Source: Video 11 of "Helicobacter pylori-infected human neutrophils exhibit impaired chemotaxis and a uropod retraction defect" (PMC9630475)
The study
The authors isolate neutrophils (PMNs) from the blood of healthy human donors, infect some with the bacterium Helicobacter pylori, and test how infection affects their migration toward chemoattractants. They compare infection with drugs that act on the cell's contractile machinery.

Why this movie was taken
It is one of the drug conditions without infection. Uninfected PMNs, assayed at 8 hours, were treated with 15 µM Y-27632, an inhibitor of the kinase ROCKII. In the EZ-TAXIScan live imaging chamber, cells are loaded in the top chamber and the attractant fMLF (1 µM, 1 µL) is injected into the bottom chamber, so the gradient rises toward the bottom of the image. Single panel, apparently transmitted light; no fluorescent marker is described. The method gives 3 images per channel per minute (one every 20 s) for 60 min, matching the 181 frames. No clock or scale bar is visible in the frames supplied.

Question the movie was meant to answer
How do uninfected neutrophils treated with Y-27632 move and what shapes do they take in an fMLF gradient?

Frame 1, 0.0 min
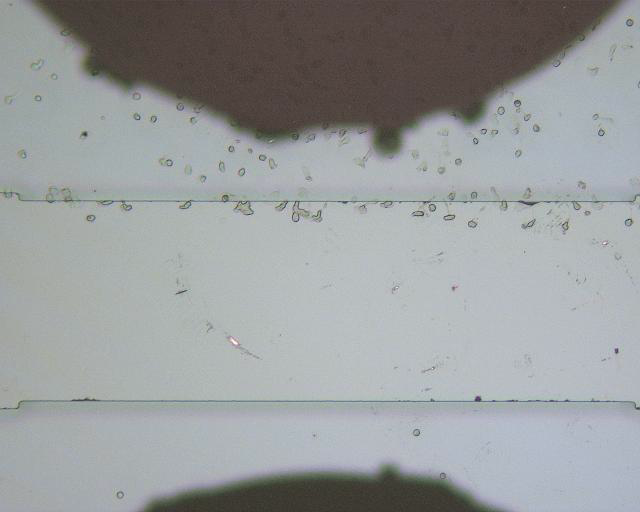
Human neutrophils crawl by dividing labour between two ends. Their formyl peptide receptor FPR1 senses fMLF and, through Gi, drives Rac and Arp2/3 actin assembly that pushes out a front, while RhoA and ROCK activate myosin II, which squeezes the rear, detaches the tail and suppresses competing fronts. Y-27632 blocks ROCK, so this experiment asks what remains when sensing and protrusion are intact but rear contraction is weakened. In other work, neutrophils with weak RhoA and myosin contraction fail to retract the uropod [PMC3808352], and neutrophil-like cells depleted of RhoA make several pseudopods [PMC11795228].

The cells begin in the loading chamber and must cross the shallow terrace toward the fMLF source on the far side. At this moment most remain on the loading side, many still compact and rounded, while others are lined up along the entry edge. About two dozen have already entered the terrace's first stretch, so some have probably begun responding, although loading alone could have put them there. Several of these are elongated, bent or branched, and a few have thin extensions reaching back toward the edge, consistent with poor tail retraction. One frame cannot show whether these shapes persist or come from squeezing under the edge. The middle of the terrace holds mostly static-looking debris, and the few round cells beyond it cannot be counted as migrants yet.

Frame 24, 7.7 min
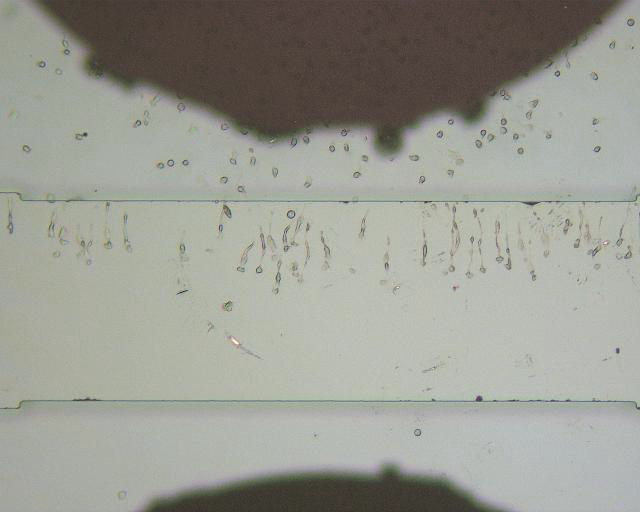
The neutrophils have read the fMLF gradient and are moving up it, but most can't bring their rears along. In the first minute or so, the cells on the terrace stayed short, irregular and close to the entry edge. By about 3 to 4 minutes their bodies pointed toward the source, and they have since stretched into long, nearly parallel strands, with the leading bodies roughly 40% of the way across. FPR1 sensing and Rac-driven protrusion evidently still work. The tails lengthen as the fronts advance, which fits weak myosin II contraction leaving the rear stuck down. The paper's other 8-hour movies support this: at the same time untreated cells are mostly compact and their leaders are past 60%, while cells given blebbistatin, which blocks myosin II itself, form similar strands. Y-27632-treated cells at 4 hours stay mostly compact, however, so the drug alone doesn't guarantee strands.

Because these shapes grow well beyond the edge, squeezing at entry cannot explain them alone. Some swellings are stretched cell contents: one strand began as a single oval cell, which from about 3 to 4 minutes drew out into a dense rear swelling and a small front joined by a thread. Elsewhere, cells following one another remain possible. One compact cell that never drew out a long tail has outrun the rest, past the midpoint, probably because its rear kept up. Another round cell near the edge has barely moved since about 3 minutes, and a dense oval cell beside it has been held just inside the edge for as long, so the response is uneven.

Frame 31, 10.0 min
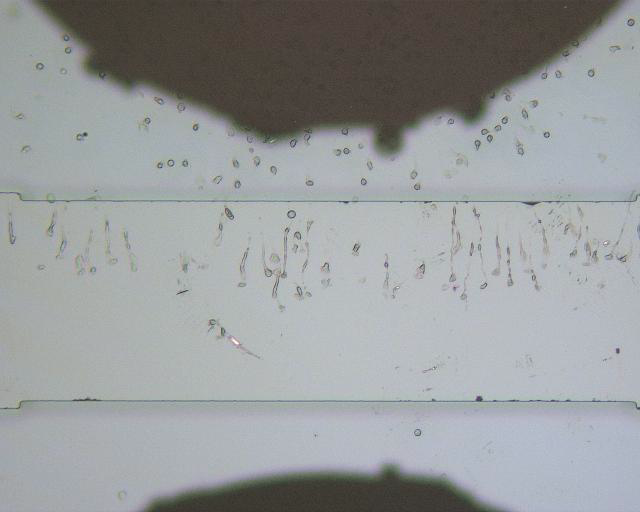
The neutrophils keep protruding up the gradient, but their advance is limited by rears that mostly stay attached. Many fronts have gained only about 5 to 10% of the terrace, so the leaders of the main group are now about halfway. Behind several of them the connection has thinned into a thread, and the swellings along it have lagged while the rounded front moved on. The strand that arose from one oval cell does this too, so stretching of a single body can produce the pattern, though trailing cells are still possible in the crowded strands.

Rear release isn't abolished. A few cells that were strands at 7.7 minutes have drawn up into short, compact bodies, probably through residual myosin II activity, elastic recoil or adhesion turnover.

The earlier pioneer has lost its lead in speed: it broadened, bent into an arch beside debris and now shows two dense ends. Competing fronts under weak ROCK signalling could do this, but so could the obstacle. The round cell near the entry edge remains unresponsive, and many cells still sit on the loading side.

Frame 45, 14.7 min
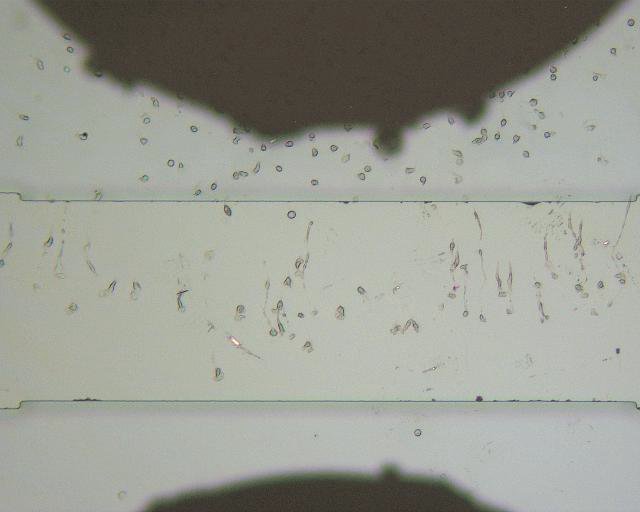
Rear release is now setting the pace: neutrophils that free their tails move up the gradient faster than those still anchored. On the loading side of mid-terrace, several cells that were strands at 10 minutes have pulled up into short bodies. Compact cells in the centre gained roughly 20% of the terrace or more, while fronts still trailing threads, mostly in the dense group at one side, gained about 10 to 15%. ROCK inhibition therefore seems to delay detachment rather than prevent it. Residual myosin II activity, elastic recoil or adhesion turnover could all finish the job.

The pioneer's stall was temporary: its two ends merged by about 10.7 minutes, and it resumed as one body, now about 87% across. It had been one cell throughout, so it formed two competing ends and then withdrew one; the debris it touched may have helped split its front. Past mid-terrace, two neighbouring cells that were apart at 14.0 minutes have come into contact, one of them bent into an arch.

Few cells have replaced this first wave at the entry edge, although many remain in the loading chamber. The round cell there hasn't moved, and the dense oval cell beside it is still held in place.

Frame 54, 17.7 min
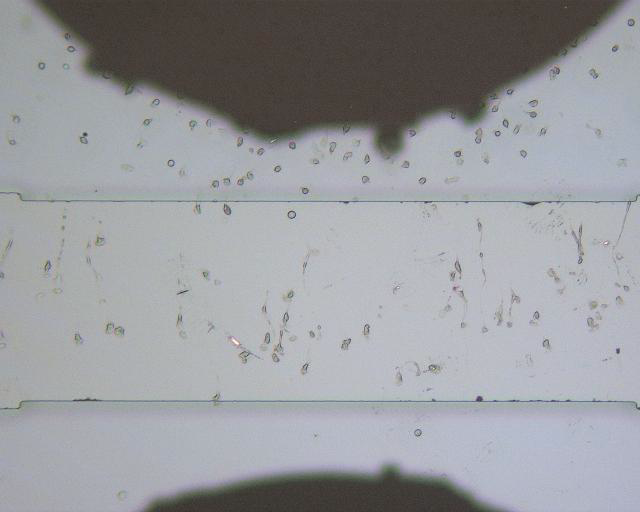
The neutrophils are splitting by how well they release their rears, and still-tethered cells are falling behind. Compact cells on either side of mid-terrace gained about 15 to 20% of its length, whereas two fronts still trailing threads crept only about 6%. Along one thread the swelling barely moved, favouring stretched or shed cell material over a following cell. Other strands have shortened into compact bodies, so detachment continues despite ROCK inhibition, though the movie cannot show whether residual myosin II drives it.

The two touching cells parted by about 15 minutes and are now both about 85% across. One stayed compact and is passing debris. The other, compact at 15.3 minutes, widened from about 15.7 and drew apart into a dense body nearer the fMLF side and a faint second end, joined by a thin curved arm. That fits one cell failing to settle on a single front, as weak ROCK signalling might allow.

The pioneer reached the far edge by about 16.7 minutes and paused there, perhaps at the step or where the gradient changes. Behind it, entry continues slowly: a compact newcomer is already about 20% across without a long tail, so stretching isn't universal.

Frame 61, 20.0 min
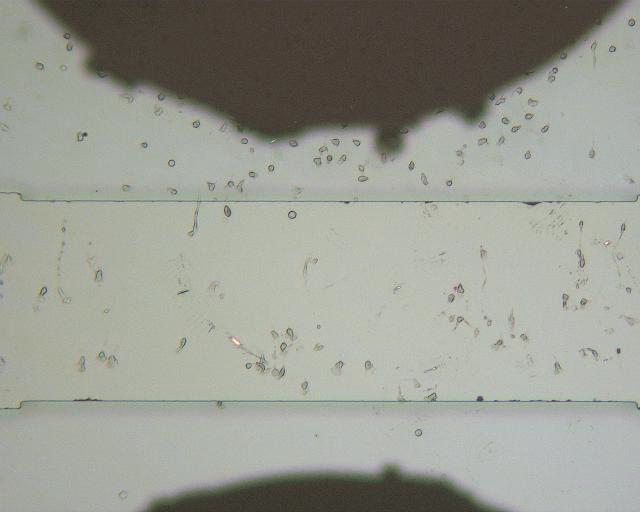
Whether a neutrophil has freed its rear still decides whether it advances. Many compact cells past midpoint gained another 10 to 18% of the terrace, and the two that separated earlier have reached the far edge, where the pioneer still lingers. Fronts on thin threads stalled: one made no net progress even as the rearmost swelling slid along its thread into the next. That looks like a tail being gathered in without pushing the front forward, though a trailing cell remains possible. Another thread is more finely beaded, probably because thin membrane tethers break into pearls when little cytoskeleton holds them open.

One advancing cell turned across the gradient from about 19 minutes and arched between two ends, which fits competing fronts under weak ROCK signalling, although debris lies beside it.

A new entrant has stretched into a strand reaching back to the entry edge, so tail anchoring isn't confined to the first wave. More cells are gathering behind that edge, while the round cell just inside stays put.

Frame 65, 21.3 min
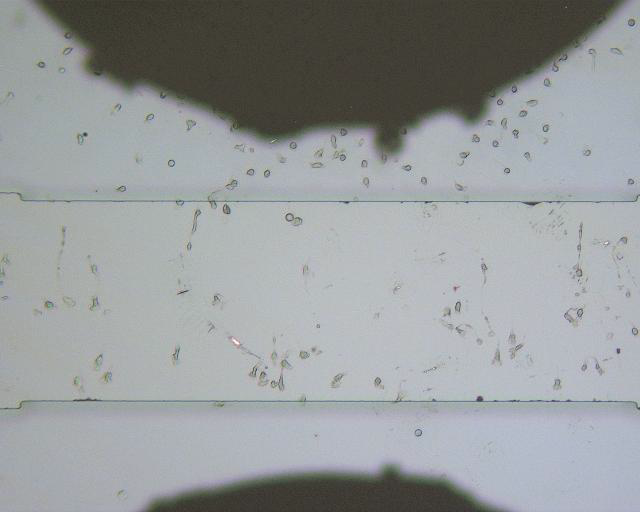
Neutrophils are starting to leave the terrace at the fMLF side, so the far edge delays them without stopping them. One flattened against it and slipped over by about 21 minutes. Another arched with a side arm at 20.7 minutes, then drew back into one body at the edge, so extra protrusions can be resolved even with ROCK inhibited.

The cell that arched earlier hasn't resolved: its two ends now point up the gradient side by side, joined by a thinning bridge. Two competing fronts under weak rear contraction fit, though two adhering cells would look similar.

Compact cells commonly gained 6 to 14% of the terrace. A previously stalled front advanced about 6%, drawing its thread out again, while the front of the finely beaded thread stayed put. The recent entrant has freed its rear from the entry edge but remains stretched. Another newcomer bumped into the round cell, which shifted slightly without polarising, so it is probably not responding.

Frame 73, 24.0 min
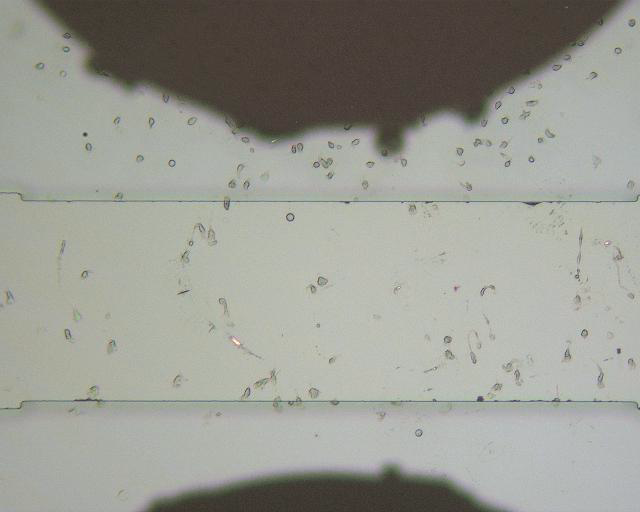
Rear release keeps deciding who advances, and the neutrophils are now showing that an extra front can be withdrawn. The two-ended cell beside debris near the fMLF side stayed bridged until about 22.7 minutes; one end then drew into the other, leaving a single body with a tail. That favours one cell with competing fronts. A second joined pair, nearer mid-terrace, instead separated into two advancing bodies, so those were probably touching cells. By 23.7 minutes another cell had bent into an arch, with no obvious obstacle touching it, as weak ROCK signalling might allow.

One previously stalled front on a strand gained about 14% of the terrace and now looks separate from it. The strand left behind could be shed tail or a stretched trailing cell.

The newcomer that bumped the unresponsive round cell left it and gained roughly 30%, so that contact didn't stop migration. Several neutrophils now crowd the far edge, and one stretched as it crossed, trailing a thin tail.

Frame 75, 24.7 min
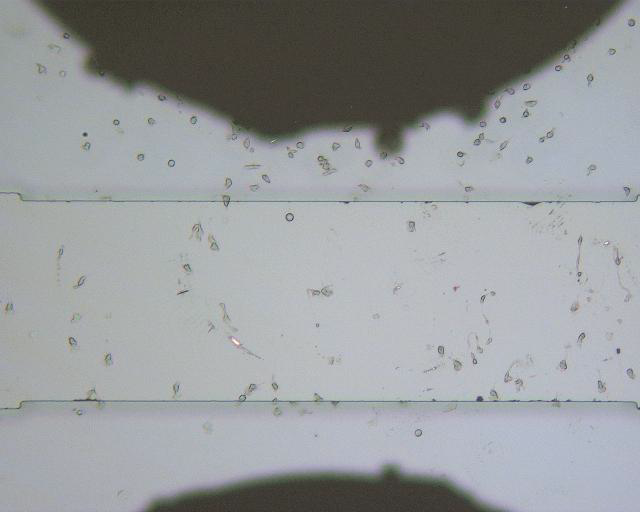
The neutrophils keep advancing, but ROCK inhibition still leaves them slow to settle on one front and clear the rear. The arched cell without an obvious obstacle became lopsided by 24.3 minutes: one dense end moved up the gradient while the other shrank into a small knob, the bridge thinning to near invisibility. This fits one front winning while the losing side lags as a tail, though shed material or a small second cell remains possible.

Rear retraction differs between neighbours close to the fMLF side. One cell drew a broad tail up to its body within 40 seconds, while another pushed its front forward and left a long, curved tail. A looped, two-ended cell barely advanced. On the anchored strand, the rearmost swelling slid forward with almost no gain in front, supporting the gathering-in of tail described earlier.

Many compact cells gained 3 to 6% of the terrace, and a new entrant gained nearly 9% without a long tail.

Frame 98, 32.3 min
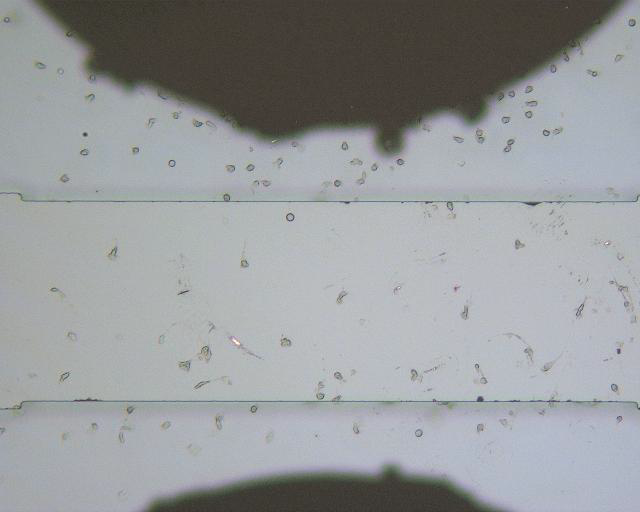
The first wave of neutrophils is finishing its crossing: about fifteen cells now lie beyond the fMLF-side edge, up from about five at 24.7 minutes, while newcomers enter sparsely. Directional sensing clearly survives ROCK inhibition. Late tails can still hold a cell: one reached over that edge trailing a long, fine thread by about 30 minutes, but at 32.3 the thread remains and the body has slipped back onto the terrace side.

On one anchored strand, the gathered rear body had arched. The end that had seemed to be losing then spread into a new front, took over the dense body and left by about 28 minutes as an independent polarised cell. It moved across the gradient, then turned toward the source, drawing a long curved tail. Because this strand appears to trace back to one body that entered in the first minutes, a stretched cell tearing into separate motile parts is the likelier reading, though a trailing cell isn't excluded. In other work, neutrophil cytoplasts without a nucleus can still crawl [PMC13419584].

The looped cell ahead gained only about 8% of the terrace, and its loop collapsed into a short two-lobed body by 31 minutes, consistent with slow, but not absent, retraction. The dense oval cell held inside the entry edge was drawn back over it by about 26 minutes and rounded up there, as an attached rear might do by recoil. The round cell near it remains unresponsive.

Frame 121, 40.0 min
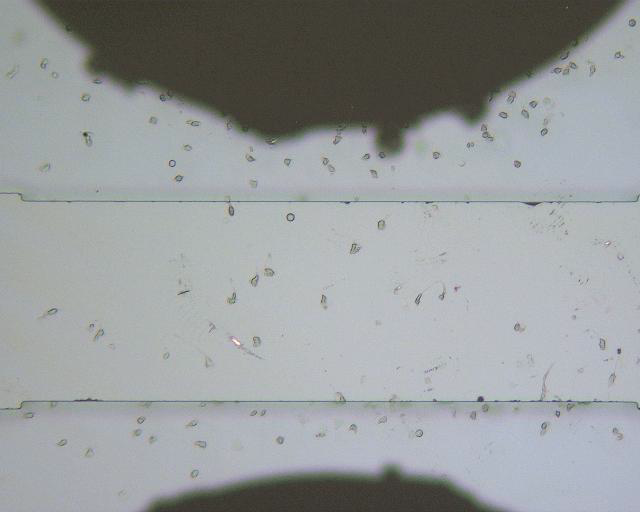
The neutrophils keep orienting toward fMLF, and one case shows two ends pulling a body apart. It entered near 32 minutes as a pale lobe leading a dense round body and gathered into one compact body by about 35.7, no larger than a typical single cell. By 37.3 it had spread into a broad, faint sheet; by 38.7 the sheet had become an arch between two dense ends. Both ends are now nearly halfway across, joined only by a fine curved thread. Weak ROCK signalling probably lets both fronts persist, each drawing the shared body thinner, though the two parts seen at entry leave a second cell possible.

Other newcomers stay mostly compact: two that crossed the entry edge around 33.7 minutes also reached halfway. A cell that trailed a fine thread at 32.3 shortened by 36 minutes and gained roughly 40% of the terrace. Tails still fail late, however: one neutrophil at the fMLF-side edge is drawn into a long strand.

The crowded strand group has largely dispersed, and about twenty cells now lie beyond that edge. The dense cell that had been pulled back over the entry edge flattened from about 34 minutes and by 39 reached onto the terrace again on a thin neck, its rear still fixed at the same spot. The unresponsive round cell hasn't moved.

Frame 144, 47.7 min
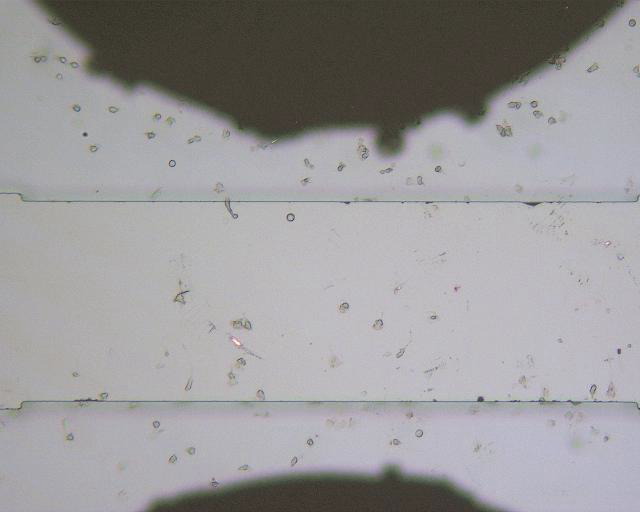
The body that arched between two ends has come apart. Its two parts kept moving toward fMLF at different speeds. By 44–45 minutes each had its own dense body and trailing thread, and now no connection is visible. The leader is about 75% across and still tailed; the slower one is at about 57% and compact, having drawn up its hooked thread after 46 minutes. Independent movement doesn't settle whether they were two tethered cells or one cell torn in two, because fragments can crawl. Each outline is only about 60 to 80% of the single body seen at 36 minutes, which leans toward tearing; a nuclear stain would be needed to decide.

Late tails at the fMLF-side edge still resolve: the strand seen there at 40 minutes shortened over a few minutes, and another that grew nearby had gone by about 46. A neutrophil that entered around 42.7 minutes gained roughly 40% of the terrace, then slowed and spread into a three-cornered shape against debris. Slow rear release and obstacles, rather than lost sensing, still seem to limit progress. At the entry edge, the anchored dense cell repeatedly stretched onto the terrace and shortened without freeing its rear, and is stretched now. The unresponsive round cell still hasn't moved.

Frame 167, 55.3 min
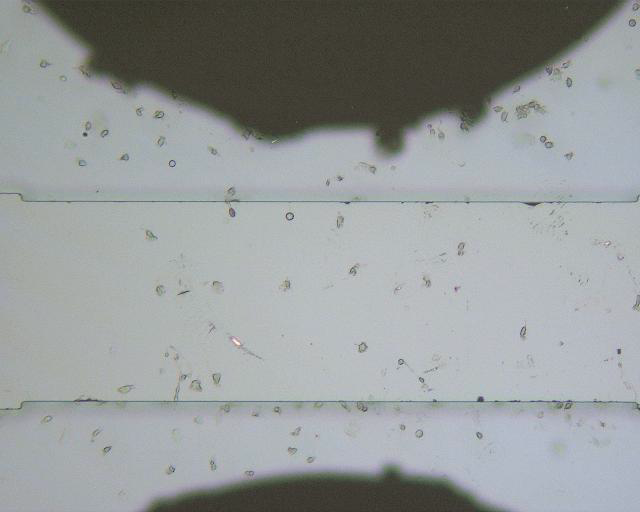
A late group of neutrophils is entering the terrace, so the fMLF gradient is still readable and ROCK-inhibited cells can still polarise after nearly an hour. About nine have spread out in its first two-thirds since 49 minutes. The fastest, which entered around 49 minutes, is now about 65% across.

Unlike the first wave, these cells mostly clear their rears quickly. One stretched into an arc at 50.3 minutes but shortened within about a minute; others turned sideways, bent or briefly flattened, then continued as single bodies. Sparser entry may mean fewer contacts, or residual myosin II and adhesion turnover may suffice.

Failure persists locally. The body hung up at the entry edge gathered itself in by 49 minutes yet barely advanced, so shortening alone doesn't free a cell. Near the fMLF side, the separated pair met again: the slower part reached the leader's tail by about 51 minutes, joined it in an inverted V, then passed it. The former leader stalled and rounded into a small knob, and a fine thread now joins it to its old follower ahead. So separation of such bodies can be reversible, and a stalled rear can change places with a moving one. The three-cornered neutrophil left its debris by about 50 minutes. The round cell remains unresponsive.

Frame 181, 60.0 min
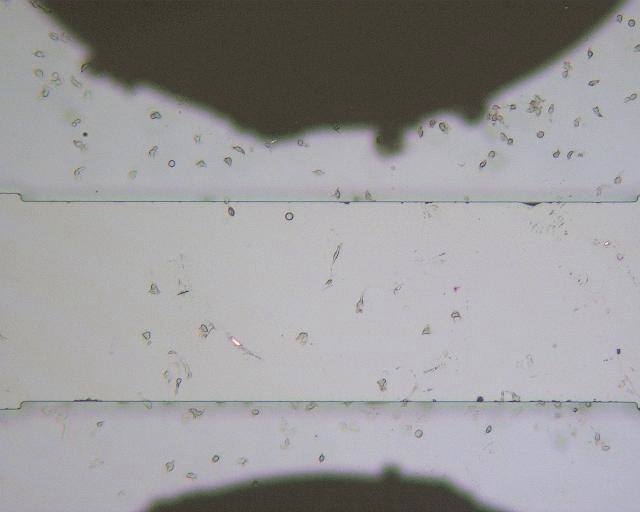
The neutrophils end the hour still climbing the fMLF gradient, so sensing and front protrusion have persisted under ROCK inhibition. What stays unreliable is coordination between front and rear. Most of the late group gained about 17 to 34% of the terrace as fairly compact bodies, including one that brushed debris around 57 minutes and continued.

My remark that this group mostly clears its rears needs qualifying. From about 58 minutes one cell stretched into a strand: a small front advanced while a dense, spindle-shaped rear stayed nearly put, and a neighbour now trails a short, thin tail. Another broadened into an arch at the fMLF-side edge. Weak myosin II contraction could explain both shapes, though the edge may have shaped the arch.

I see no clear new arrivals since 55 minutes. Polarised cells move about in the loading chamber, and two linger behind the entry edge, so crossing it remains a bottleneck. The hung-up body and unresponsive round cell remain there. Occasional tails and two-ended cells also appear in the paper's untreated 8-hour movie, so these late shapes cannot be credited to the drug one by one.

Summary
Neutrophils climb fMLF by coupling an FPR1-driven, actin-rich front to a rear that ROCK and myosin II squeeze and detach. Here Y-27632 targets ROCK. The cells began mostly in the loading chamber or near the entry edge. Bodies pointed toward the source by 3–4 minutes, and by 7.7 minutes many had become long, parallel strands, as fronts advanced faster than rears released. At least one strand, with a swelling at each end, came from a single stretched cell. From 10 to 20 minutes, many cells shortened and moved on while others stalled on threads.

Cells reached the fMLF-side edge from 16.7 minutes and began crossing by about 21. About fifteen lay beyond it by 32.3 minutes and about twenty by 40. A sparser, mostly compact group entered between 49 and 55 minutes and was still advancing at 60. Tails and arches recurred throughout, many resolving within minutes, but one cell stayed tied to the entry edge for nearly the whole hour. Sensing and protrusion therefore persisted, while rear release was slow and uneven, and many cells never left the loading chamber.

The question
Treated neutrophils migrate directionally, but with varied shapes and uneven progress. Some become strands with thin or beaded tails (7.7–14.7 minutes), others compact bodies, and some bend into arches or show two ends (10.0 and 24.0 minutes). Most tails eventually retract, though long tails still appear at 40 and 60 minutes.

The movie answers the question well for movement and outlines, and the paper's other movies give context. At 7.7 minutes the leading cells were near 40% of the terrace here and past 60% in the untreated 8-hour movie, where cells were mostly compact and reached the far edge by about 10 minutes. Blebbistatin at 8 hours produced similar strands, which points to weak myosin II contraction. Y-27632 at 4 hours did not, so cell age, donor or chamber also matters. Two-ended and tethered cells occur in the untreated movie too, so they aren't specific to the drug. These are single movies, and none reports myosin activity directly.

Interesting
First, stretched neutrophils may tear into parts that crawl separately. The rear of a strand that appears to trace back to one body left as a polarised cell by about 28 minutes. A body that spread at 37 minutes became two moving parts by 45, which rejoined near 51 and changed places. Two cells joined by a tether remain possible, especially for the second case, which entered as two parts. I am moderately confident for the first and unsure of the second. Mixing cells carrying two membrane dyes, with a live nuclear stain, would distinguish these.

Second, strands were commonest in the dense first wave, while later entrants were mostly compact. Crowding alone is a poor explanation, since the untreated first wave was also dense and made few strands. Drug loss, a changing gradient or selection of different cells could matter. I am fairly sure of the pattern and unsure of its cause. Varying cell density, refreshing the inhibitor and tracking a gradient dye would test it.

Third, two cells near the entry edge failed differently. A round cell stayed unpolarised from about 3 to 60 minutes, despite being bumped by migrating cells; it could be dead, lack FPR1 or not be a neutrophil, and viability, CD66b and FPR1 staining would test this. A dense cell beside it kept extending, was pulled back over the edge by 26 minutes and re-emerged by 39, always tied to one spot. That suggests protrusion without rear release, but it is one cell; imaging its adhesions would test this.

